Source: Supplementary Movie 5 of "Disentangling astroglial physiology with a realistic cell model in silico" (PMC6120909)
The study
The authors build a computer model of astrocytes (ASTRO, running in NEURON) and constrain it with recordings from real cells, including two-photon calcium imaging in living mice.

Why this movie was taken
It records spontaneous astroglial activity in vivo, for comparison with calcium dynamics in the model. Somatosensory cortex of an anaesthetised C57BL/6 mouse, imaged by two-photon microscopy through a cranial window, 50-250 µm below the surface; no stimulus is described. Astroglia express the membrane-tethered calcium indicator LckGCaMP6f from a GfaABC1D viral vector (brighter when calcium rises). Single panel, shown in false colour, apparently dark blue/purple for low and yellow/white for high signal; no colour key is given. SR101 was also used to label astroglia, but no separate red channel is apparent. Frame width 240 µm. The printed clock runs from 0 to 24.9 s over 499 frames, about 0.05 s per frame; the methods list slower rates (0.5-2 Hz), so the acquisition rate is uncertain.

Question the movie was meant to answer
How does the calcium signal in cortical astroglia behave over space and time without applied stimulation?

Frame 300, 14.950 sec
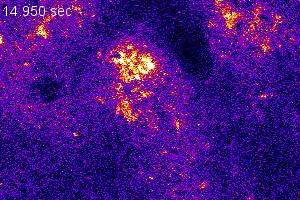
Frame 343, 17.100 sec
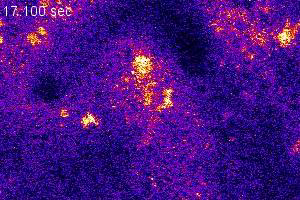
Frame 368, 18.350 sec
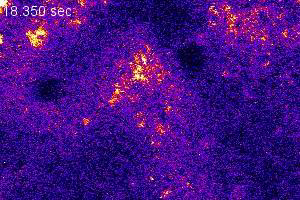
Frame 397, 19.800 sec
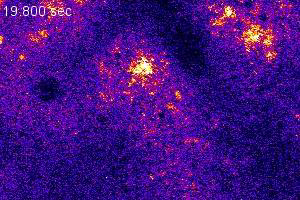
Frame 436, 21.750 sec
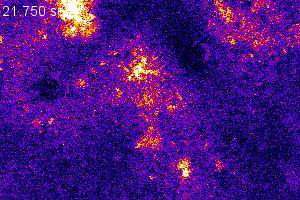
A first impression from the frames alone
A late relay runs through stepping-stone sites that had flickered along the same path earlier. Seen: an arm from the core lights toward the rounded vessel at 13.5-14.2 s, 18.35 s and 22.75-22.85 s, ending in small spots at about the same places. The distal spot occurs at 17.05-17.1, 18.35-18.45 and 22.75-23.45 s within a few micrometres. At 24.05-24.15 s a ~30 µm patch forms between the arm spot and this distal spot, and by 24.7 s a saturated patch lies about 12 µm beyond it. Inference: one branch may have a set of excitable sites. Repeated small events could mark or prime a route that later carries a larger rise by calcium-induced release. Separate processes sharing one input would look similar.

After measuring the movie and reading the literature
Repeated calcium spot joins a larger rise once
In an anaesthetised mouse's cortex one tiny spot of astroglial calcium lights up again and again at the same place, and one of its six bouts runs into a larger calcium rise, but the supposed outward relay along a primed route from the bright core is not what the movie shows.

The tests that the relay needs came out against it, and one cannot be run: no structural channel shows whether the sites share a branch or a cell.

The reader proposed that an arm from the bright core, an arm spot A, a distal spot D and a far patch F form a chain of excitable sites, primed by small events and later used by a larger rise.

The parts are mostly real. The field is stable and events vanish when pixels are scrambled in time. D is lit in six bouts, three sharing a centroid within a third of a pixel. Near the end a patch P forms and then F appears 16 µm beyond D.

The outward relay is not there. Half-rise in the last episode runs D (467), the D-facing side of P (476-482), P centre (482), the D-F gap (486), F (494). The preceding arm bout had ended by 464, and A relit only with P. The larger rise therefore grew from D's side toward the core before turning outward. F had already fired almost as brightly at frames 86-111, spreading from F to D, before any D bout. P's centre, mid-route, had been quiet. Before the finale A and D are not significantly coupled (p=0.63 in frames 260-470).

Does flickering mark where larger rises start? One of six D bouts runs into the larger rise. Over the field, 7 of 49 larger events outside the core start at a repeatedly active site against 7.7 expected. Prior small events are enriched at best marginally, in one of three windows. Both tests detect a planted case. For the single D-P-F episode, the link is continuous at every threshold tried, but a remote patch L lights at the same frames without a visible bridge, so shared timing or chance remain open. Seen: position, order, continuity. Untested: cause, shared branch, calcium-induced release.

I commit to ordinary hot-spot activity with one larger rise beginning beside a hot spot (about 70%); chance neighbourhood is the main rival.

The paper uses this movie for cell-scale waves of about 4 µm/s and models fixed release clusters for slice data; it does not describe this route. The printed clock would make P to F about 63 µm/s; the Methods frame rate gives a value near the published speed, so the clock is probably wrong. Recurring hotspots in vivo (PMC4632942), node-led spread in slices (PMC7170846), local-to-global growth (PMC11649242) and inward spread (PMC11089000) are in print. What remains is one unreplicated example.

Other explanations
(a) Chance neighbourhood of a recurring spot and an unrelated larger rise, about 20%. For: 1 of 6 bouts; the seed test is at chance; 24% of the field crosses a modest threshold at least four times, and rotated paths often have many events at both nodes, e.g. [12,3], [11,5], [10,3] against [10,7]. Against: continuous onset gradient from D's side.
(b) Shared input or timing, about 10%, could also add to the others. For: remote patch L (15,90), 79 µm from P, is lit at the same frames (480-493), S (148,145) at 483-491, no visible bridge from L. Not separable without neuronal or arousal recordings.
(c) Outward relay core-A-D-F as first read, under 5%: contradicted by onset order, the early F-to-D event and absent A-D coupling.
(d) Artefact, under 3%: drift small, no duplicates, scrambled control empty; z motion in single frames (vessel outline at 368) is not excluded.

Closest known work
Nearest: PMC4632942 (opened): spontaneous spot-like astrocyte calcium domains cluster in hotspots in awake visual cortex. Same: fixed recurring spots in vivo. Differs: population statistics, no spot-to-larger-rise sequence.
PMC7170846 (opened): in slices, signals appear first at a node in 84% of ordered cases and may pass node to node, or reflect sequential external input. Same: small site leads neighbours and the same two rivals; differs: sub-micrometre structure resolved.
PMC11649242 (opened): evoked responses start in arbor domains and become whole-cell surges above about 23% of the arbor; inward then outward.
PMC11089000 (opened): centripetal spread in hippocampal astrocytes, with much local activity that does not propagate.
PMC7253181, PMC4288706, PMC3706728 (search listings only): puff-to-wave and nucleation ideas.
Left as new: only this single unreplicated D-P-F episode, with no new principle.

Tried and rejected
An assumed Fire colour table fitted badly (mean residual about 32); the kymograph and sheets using it are illustrations, numbers use red+green (correlation 0.90). Whole-frame shuffling as a noise control fragmented real events and was replaced by per-pixel scrambling. Threshold 45 merged core activity; 90 was used. Small-event recurrence within 4 µm is 45% against 31% jittered (97.5th percentile 35%), supporting hot spots, though jitter can leave active tissue. Priming and hot-spot seeding were tested field-wide and not supported.

